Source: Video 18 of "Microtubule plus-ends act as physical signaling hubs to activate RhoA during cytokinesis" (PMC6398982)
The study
The authors use live TIRF microscopy, which shows only the part of the cell close to the coverslip, to follow cytokinesis regulators in dividing Drosophila S2 cells flattened on concanavalin A-coated glass, and test which kinases and binding partners matter for their behaviour.

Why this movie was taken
It is one of the drug wash-in experiments. One dividing S2 cell expresses MKLP1-EGFP (a kinesin subunit of the centralspindlin complex) and TagRFP-T-Rhotekin (a reporter of active, GTP-bound RhoA). The Polo kinase inhibitor BI 2536 (1 µM) is added during filming, between 01:27 and 02:55 on the clock; later frames carry the label '+ BI 2536'. Layout: top left MKLP1 (grey), top right Rhotekin (grey), bottom left merge (MKLP1 green, Rhotekin red), bottom right clock (min:s). Frames are stated to be 5 s apart; the clock runs from 00:00 to 10:25. Scale bar 5 µm.

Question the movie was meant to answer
Where are MKLP1 and the active RhoA reporter before and after the Polo inhibitor is added, and does either signal change, and when?

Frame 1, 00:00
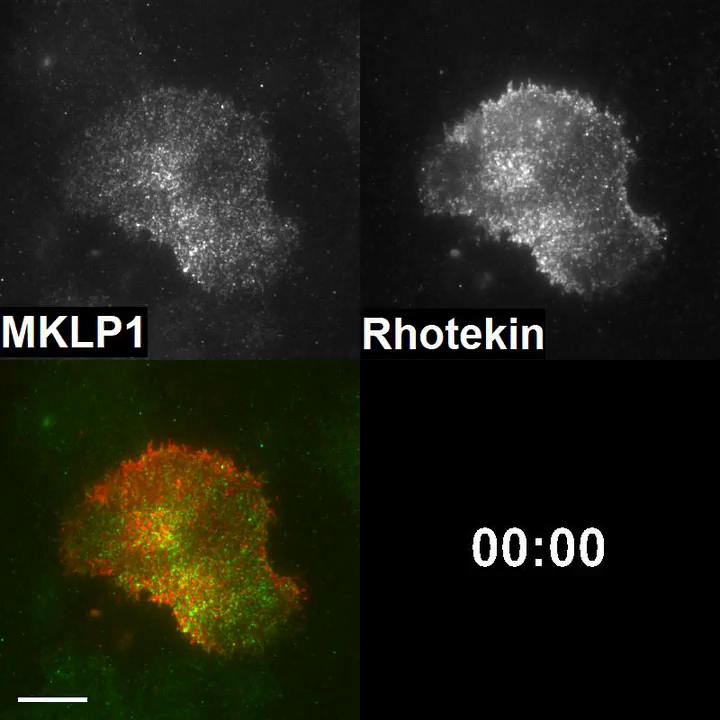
The cell is an S2 cell, apparently early in cytokinesis, that has begun to build an active RhoA zone on the membrane against the glass. In animal cells, anaphase microtubules position this zone. Centralspindlin, made of MKLP1 and a RacGAP subunit, gathers on microtubules and at the equatorial cortex, where it helps the RhoGEF Ect2 (Pebble in flies) load RhoA with GTP. Active RhoA then drives formin-mediated actin assembly and myosin II activation, which form the contractile ring. Polo kinase is known from other work, mainly on human Plk1, to promote binding of Ect2 to the RacGAP subunit. Adding BI 2536 will therefore ask whether MKLP1 localisation, RhoA activity or both need continuing Polo activity.

The drug is not yet in. MKLP1 is scattered as fine puncta over the basal cortex, densest in a patchy tract from the cell's middle to its indented margin. Rhotekin is enriched along much of the same tract, so RhoA is probably most active where centralspindlin is concentrated. Rhotekin also marks the spiky cell edge, where MKLP1 is sparse; that may be RhoA activity outside the equator or simply folded membrane. The indentations on opposite sides suggest early furrowing, but one frame cannot separate ingression from irregular spreading.

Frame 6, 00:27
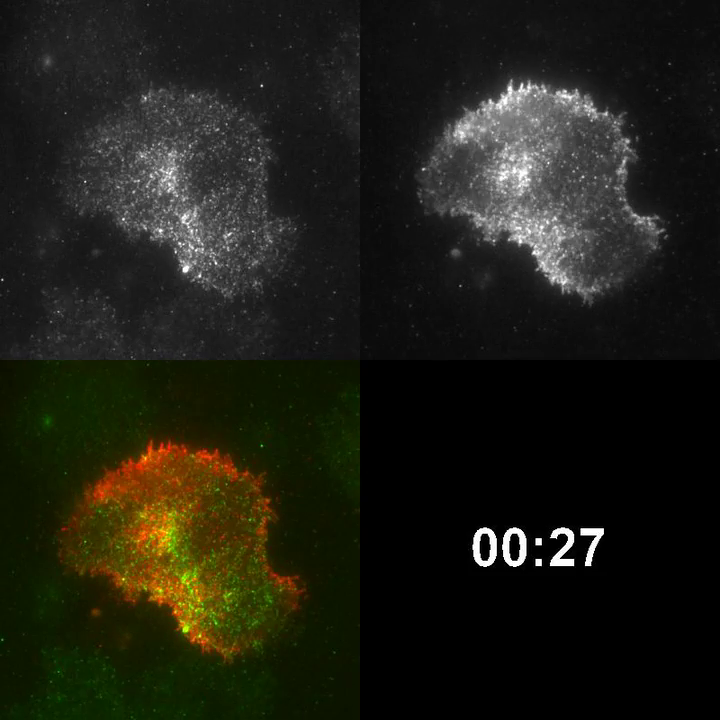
The cell is concentrating centralspindlin into its equatorial tract while RhoA activity becomes more uneven across the basal cortex, all before the drug is added. MKLP1 puncta thin out over the flanking cortex but remain dense along the tract, and one spot where the tract meets the indented margin has become clearly brighter by 00:22 and stays so at 00:27. Microtubule plus ends probably deliver or cluster MKLP1 there, but the microtubules are unlabelled, and tract sharpening could also reflect loss of MKLP1 from elsewhere.

Rhotekin keeps its central patch and the band beside the indented margin, while it dims across the cortex on the opposite side of the tract. Active RhoA is therefore probably being confined near centralspindlin, though not exclusively: the spiky edge far from the tract also stays bright or strengthens. The outline barely changes, so furrowing is still unproven. This enrichment is the baseline against which loss after BI 2536 must be judged.

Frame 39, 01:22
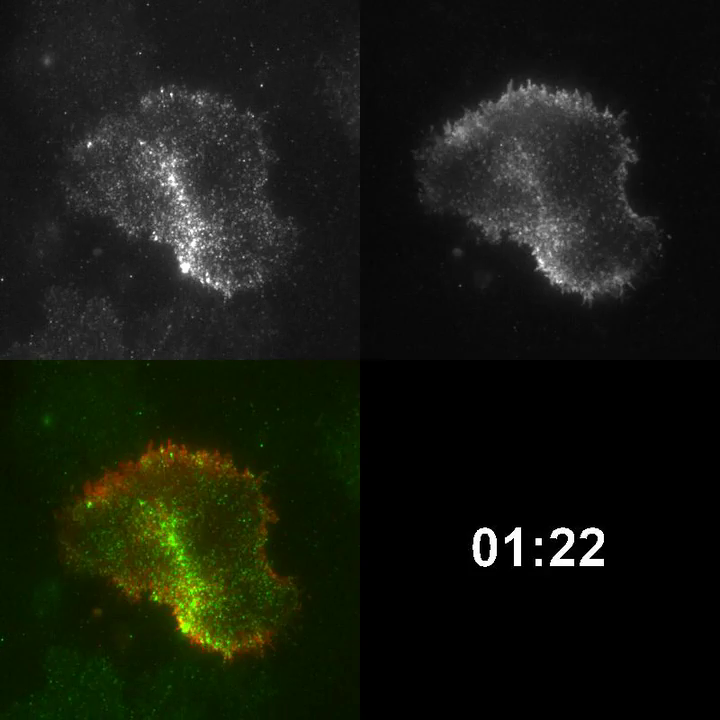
The cell has compacted centralspindlin into an almost continuous equatorial band, still before the inhibitor. MKLP1 puncta brighten and merge steadily along the tract while the cortex on either side thins, and the build-up now extends from the indented margin along the edge of the smaller lobe. Recruitment through microtubules, reinforced by centralspindlin clustering, probably explains this.

Active RhoA is narrowing onto the same line. Up to 01:17 Rhotekin's broad patch beside the line loses about a quarter of its signal, while Rhotekin holds along the band and strengthens at the indented margin and the smaller lobe's edge. The sharp, cell-wide Rhotekin drop at 01:22 leaves this pattern unchanged, so it is probably an illumination or focus change, and it cannot be a drug effect.

MKLP1 puncta also appear along the spiky far edge, including a spot where Rhotekin had already brightened by 00:42. The band, if extended, would meet this edge rather than the opposite indentation, which gathers no MKLP1. The far edge may therefore be the other end of the division plane, and my earlier reading of paired furrows is weaker; the outline has barely moved.

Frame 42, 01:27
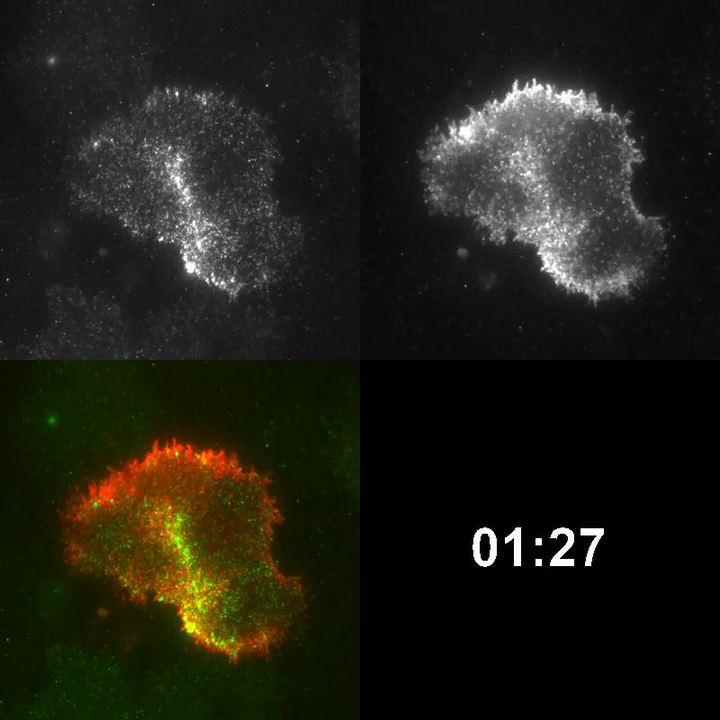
The cell enters the drug gap with its equatorial RhoA zone intact and overlapping the centralspindlin band. Rhotekin rebounds across the whole basal surface within 5 s, in the same pattern it had at 01:22. RhoA is unlikely to be reactivated everywhere at once, so this supports the earlier drop being optical. MKLP1 stays level in band and flanks while Rhotekin swings, so centralspindlin was neither released nor recruited in step with it.

Active RhoA runs along the tract from the cell's middle and broadens toward the indented margin, where its strongest equatorial signal coincides with the MKLP1 cluster. Near the cell's middle the Rhotekin zone is wider than the MKLP1 band, about 2.3 against 1.6 µm, as expected if active RhoA or its activator spreads in the membrane from centralspindlin, though that is a guess. Rhotekin is strongest at the spiky far edge, where MKLP1 remains modest; RhoA activity there may depend less on local centralspindlin, or folded membrane may inflate the reporter.

The outline has not furrowed further. For judging BI 2536, the tract's contrast against neighbouring cortex will be a safer measure than absolute brightness.

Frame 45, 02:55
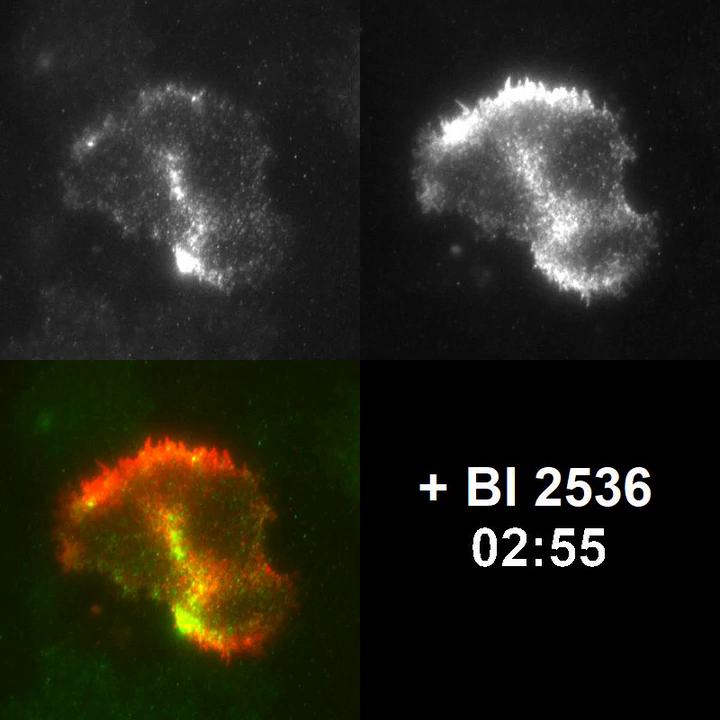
The cell still holds both centralspindlin and active RhoA at its equator in the first frame with BI 2536, and both are more concentrated than before the gap. The MKLP1 cluster at the indented margin has grown into a large bright mass, and the band above it stands out as most flanking cortex stays sparse. Rhotekin's tract is brighter and now extends toward the opposite indentation, where MKLP1 remains sparse. Its brightest equatorial patch lies beside the largest MKLP1 cluster, more than 2 µm away, rather than on it, so RhoA activity does not simply scale with local centralspindlin.

The far edge has intensified in both markers: MKLP1 puncta have become clusters along the same arc where Rhotekin is strongest. Because the band points at this arc, the cell is probably building centralspindlin and active RhoA at both ends of its division plane.

The 88 s gap hides when the drug went in, so this build-up probably includes pre-drug growth, and inhibition may only be starting. Both markers are clearly less sharply focused than before the gap, which exaggerates the coarsening of MKLP1 but not Rhotekin's retained contrast. The furrow has not clearly deepened.

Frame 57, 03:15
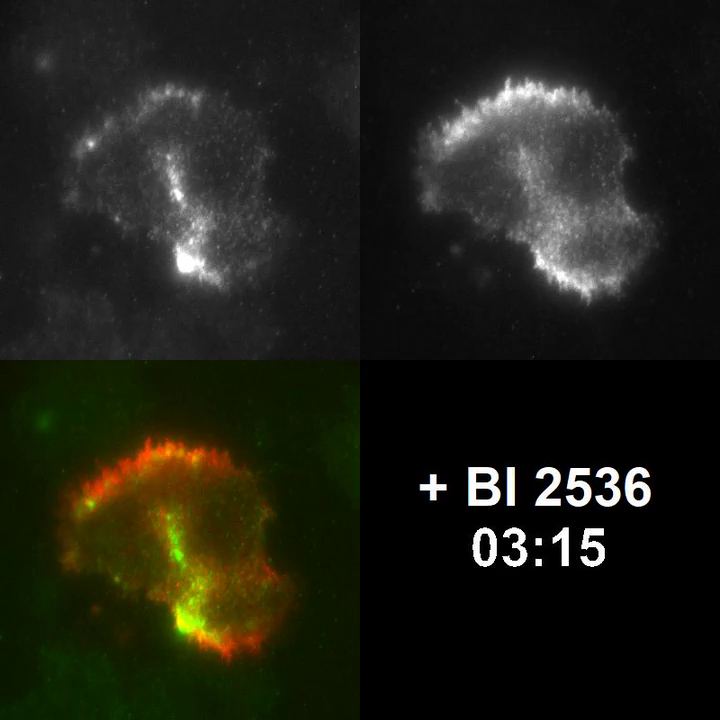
The cell is losing active RhoA from its equator while keeping centralspindlin there, the first sign that the two are uncoupling under BI 2536. Rhotekin along the tract is already lower at 03:00 and has lost about a quarter of its signal by 03:10, a larger loss than on the flanking cortex, and the strong patch beside the largest MKLP1 cluster fades with it. MKLP1 along the band falls by only about a twentieth, and its mass at the indented margin stays bright. Puncta become indistinct in both markers together, so that change is loss of focus rather than disassembly.

Loss of Polo activity probably weakens Ect2's activation by centralspindlin, so GTP hydrolysis outpaces RhoA reloading and the reporter leaves the membrane. In human cells Plk1 phosphorylates the RacGAP subunit to create the docking site for Ect2 (PMC2680334). MKLP1 retention argues against collapse of the whole equatorial scaffold, though Ect2 is not visible here.

The crown of the far edge holds until 03:10, then dims at 03:15 along with the rest of the basal cortex, so that last step is probably optical. The tract's earlier, selective loss is harder to explain that way. The smaller lobe's margin keeps strong Rhotekin, and the outline barely moves.

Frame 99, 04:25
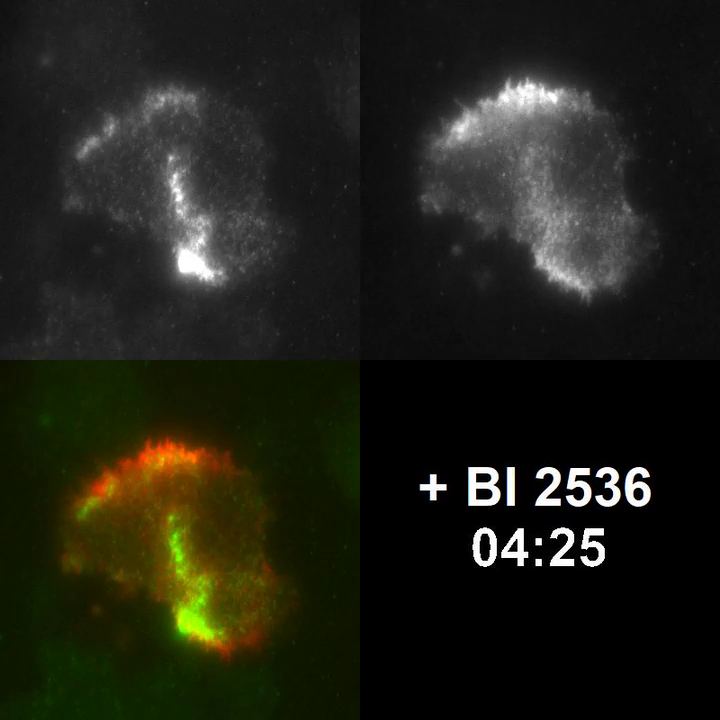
The cell keeps, and even consolidates, its centralspindlin band under BI 2536, while the first fall in equatorial RhoA activity levels off. MKLP1 fills in along the tract, and its mass at the indented margin stays intense and spreads a little further along the smaller lobe's edge. Rhotekin's excess over the neighbouring cortex changes little from about 03:25, leaving a haze roughly twice the width of the MKLP1 band and centred on it. RhoA inactivation is therefore incomplete; residual Polo activity, or Ect2 that remains bound, could explain the remainder.

The losses are now clearer elsewhere. Beside the growing MKLP1 mass, the smaller lobe's margin gradually loses the strong Rhotekin it still had at 03:15. More MKLP1 therefore does not sustain RhoA activity here, as expected if Ect2 activation needs Polo, although bleaching could contribute to the dimming.

The crown of the far edge, where the line of the band would meet it, stays Rhotekin-rich while its shoulders fade, and MKLP1 puncta there have gathered into short bands just inside it. This arc is better read as the other end of the division plane than as an unrelated RhoA pool. The outline shows no clear furrow ingression.

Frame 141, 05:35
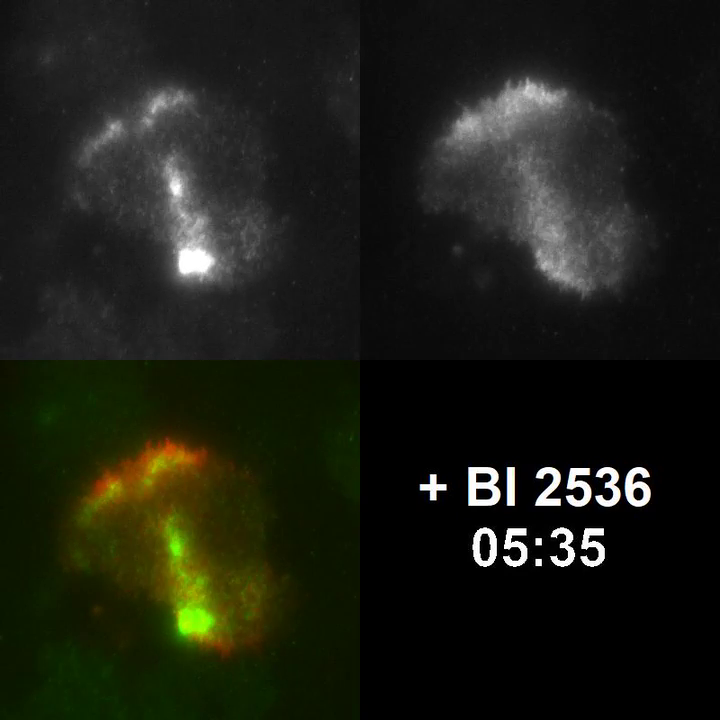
The cell is gathering its retained centralspindlin into fewer, denser foci while active RhoA wanes more at the margins than along the equator. MKLP1 withdraws from the smaller lobe's edge between 04:45 and 05:10, reversing the earlier spread and leaving one compact mass at the indented margin. The band above it becomes uneven, with a second focus emerging near the cell's middle. Clustering of centralspindlin or bundling of its microtubules probably drives this, so neither appears to need full Polo activity.

Rhotekin dims gradually along the smaller lobe's margin and the far edge, whose signal also retreats from one end, and the flanking cortex dims too, although bleaching could contribute. Along the tract it falls least, so the remaining zone keeps its excess over the flanks and now stands out as a diffuse band centred on the MKLP1 line, with a weak local maximum by the margin mass. Some coupling between centralspindlin and RhoA therefore survives after more than two and a half minutes in drug. Defocus at 05:35 exaggerates the final softening. The furrow has not clearly advanced.

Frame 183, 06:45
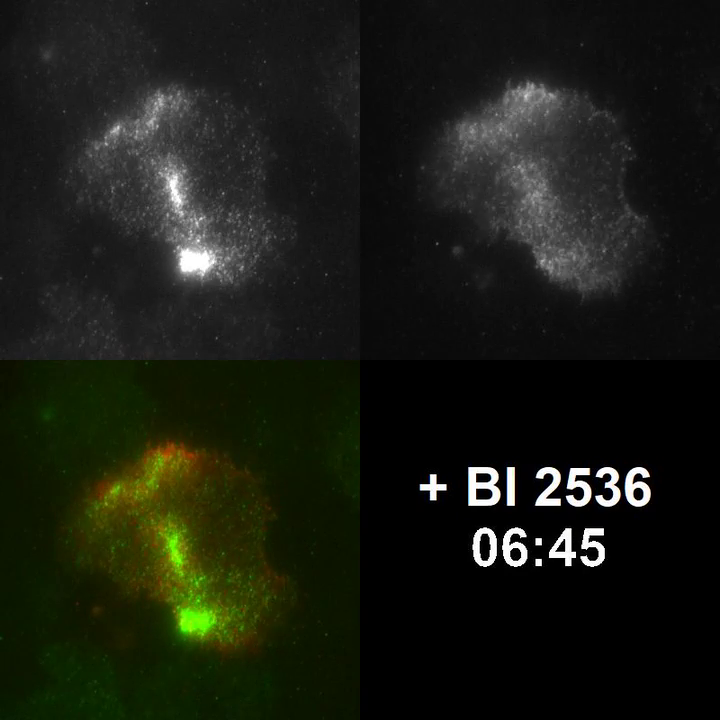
The cell holds its centralspindlin scaffold at the equator while active RhoA drains away, fastest outside the tract but now along it too. The MKLP1 mass stays fixed at the indented margin, and the focus near the cell's middle lengthens into a streak, joined to the mass by only scattered puncta. Stable microtubule bundles probably anchor both. At the far edge MKLP1's short bands persist, and the one nearest the division line now slants inward toward the middle streak, as if centralspindlin were being drawn onto a common line from both ends.

Focus recovers by 05:55, so the puncta reappearing across the cortex are not new recruitment. From then on, Rhotekin fades along the far edge and the smaller lobe's margin, and the tract loses about a quarter of its signal over the interval. What remains is still a band, centred on the middle MKLP1 streak and about twice as wide. The uncoupling is therefore one of amount rather than position: MKLP1 stays while the RhoA zone on it weakens, with bleaching as a possible contributor.

Neither the opposite indentation nor the MKLP1-rich margin advances; the former only looks sharper once focus returns. No productive furrowing is visible.

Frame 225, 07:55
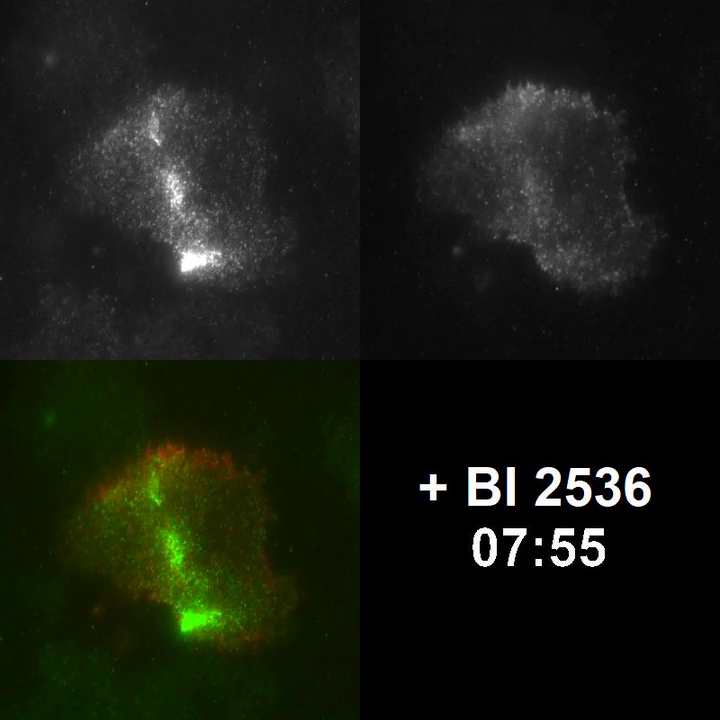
The cell is now confining its remaining centralspindlin to a single line across the equator, while active RhoA along that line weakens further without disappearing. MKLP1's bands inside the far edge persist until about 07:05. The outer parts then disperse into puncta, while the part nearest the division line, now about 1.5 µm further in from the edge than at first, forms a short, thin streak that sharpens by 07:40 to 07:55, roughly in line with the middle focus. The mass at the indented margin stays bright but tapers into a wedge pointing into the smaller lobe. Such elongated shapes suggest MKLP1 gathering on microtubule bundles, though these are unlabelled.

Rhotekin's tract falls by more than a quarter and the smaller lobe dims too, yet the tract remains about twice as bright as the neighbouring cortex, once the signal outside the cell is subtracted, and keeps close to the middle MKLP1 focus. Neither the new streak nor the wedge restores RhoA activity, supporting weakened signalling from centralspindlin to RhoA, with bleaching as a possible contributor. Rhotekin's strongest remnant is along the spiky far edge, perhaps partly folded membrane. The opposite indentation stays where it was, and no furrow advances.

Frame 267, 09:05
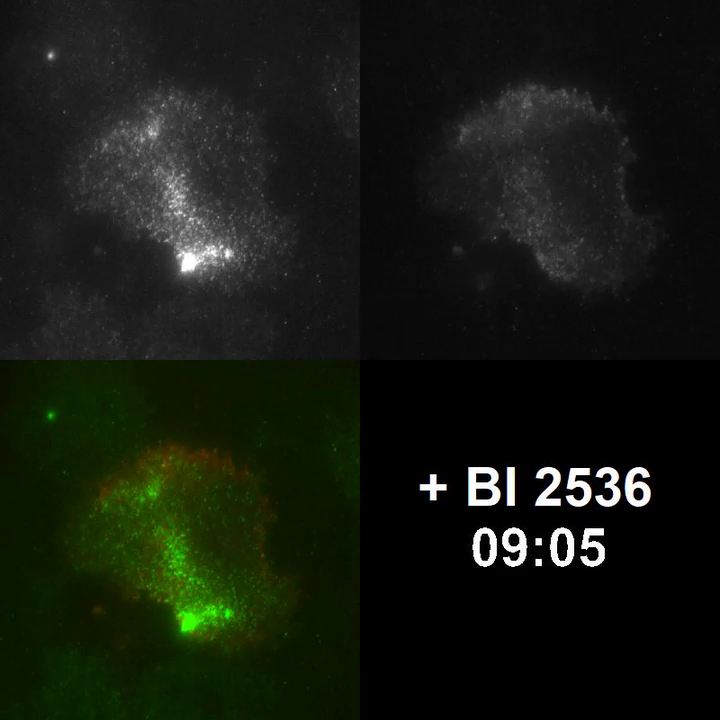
The cell is starting to loosen its centralspindlin line rather than sharpen it further. MKLP1's thin streak near the far edge shrinks to a spot by about 08:30 and is a loose patch of puncta by 09:05, while the middle focus loses intensity and spreads into a broader, grainier tract. At the indented margin, the wedge splits from about 08:25 to 08:40 into a compact, shrinking mass and smaller foci reaching into the smaller lobe. Centralspindlin is probably redistributing as its microtubule bundles remodel or slip from the evanescent field; sharper focus may exaggerate the graininess.

Active RhoA does not recover with this rearrangement, but its decline is nearly over. Rhotekin settles at a low level in the smaller lobe and along the rim from about 08:25, and the abrupt cell-wide dimming at 09:05 is probably optical. Beside the middle focus the RhoA zone weakens a little more and spreads, so the tract becomes broad and faint while still exceeding the larger lobe's cortex. The MKLP1-rich margin still does not advance, so weak residual RhoA activity is not producing a visible furrow there.

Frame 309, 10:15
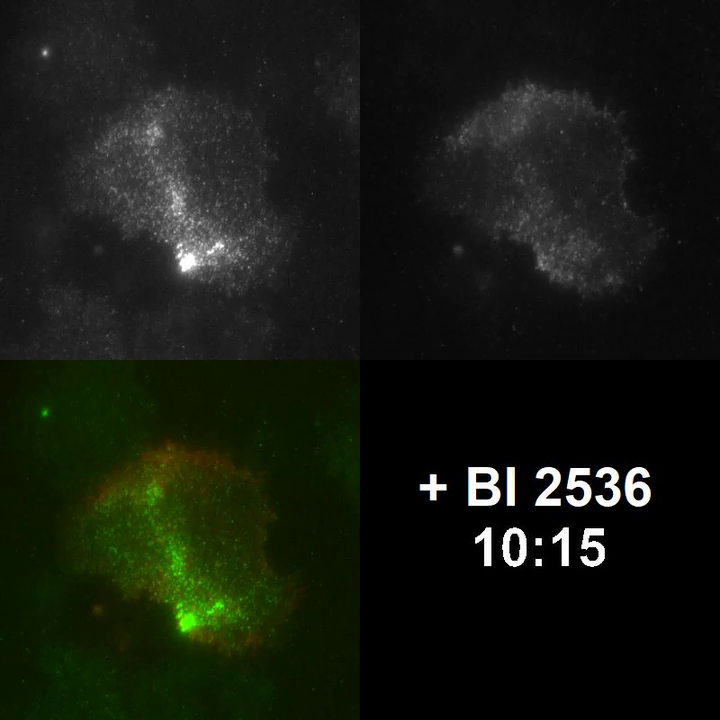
The cell ends the interval with centralspindlin still anchored at the equator, and active RhoA has not rebuilt a focused zone there. MKLP1 keeps a compact but smaller mass at the indented margin, with a short oblique row of foci still reaching into the smaller lobe. The middle focus narrows again into a thin streak from about 09:40 without regaining its intensity, so part of the loosening at 09:05 was reversible, probably reflecting microtubule bundles shifting near the membrane.

Rhotekin returns across the whole basal surface by 09:10, dips again at 09:45 and 10:00, and is back by 10:05. These cell-wide swings are probably optical; between them RhoA activity stays at a low, steady level. By 10:15 Rhotekin is broad in the smaller lobe and along the far edge, with a weak haze between them along the tract, more than twice as wide as the MKLP1 streak inside it. RhoA activity therefore persists only diffusely around a scaffold that remains narrow, consistent with Polo being needed for strong signalling between the two. The MKLP1-rich margin still does not ingress.

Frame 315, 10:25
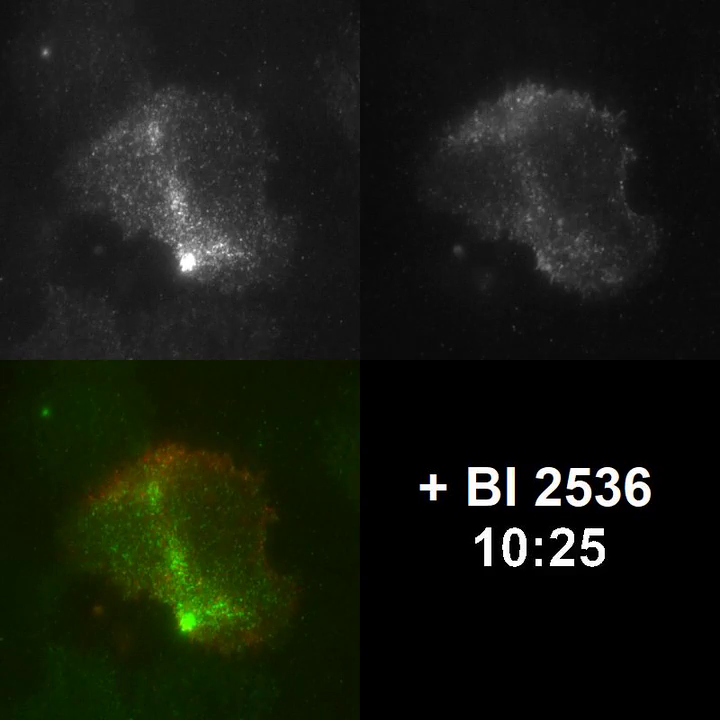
The cell keeps its centralspindlin scaffold to the last frame without regaining a strong RhoA zone, after seven and a half minutes of filming in BI 2536. The MKLP1 mass at the indented margin and the central streak hold, while the oblique row of foci in the smaller lobe breaks into loose puncta within 10 s. Those foci probably ride on dynamic microtubule tips or short bundles, while the mass is more stably anchored.

Rhotekin along the far edge shows no trend. The tract keeps a weak haze, with a faint local maximum by the MKLP1 mass, so the little RhoA activity left still roughly follows centralspindlin. Neither indentation visibly ingresses.

Overall, equatorial Rhotekin falls quickly just after the first drug frame, levels off, and then declines slowly from about 06:00 to 08:30 to a low plateau, ending about three-quarters down. MKLP1 along the same tract rises, rearranges and ends only about a third below its peak. Failing Ect2 activation by centralspindlin would explain the fast step, but Ect2 is unseen, and one cell without a vehicle control cannot exclude bleaching or normal decline after anaphase, especially for the slow one.

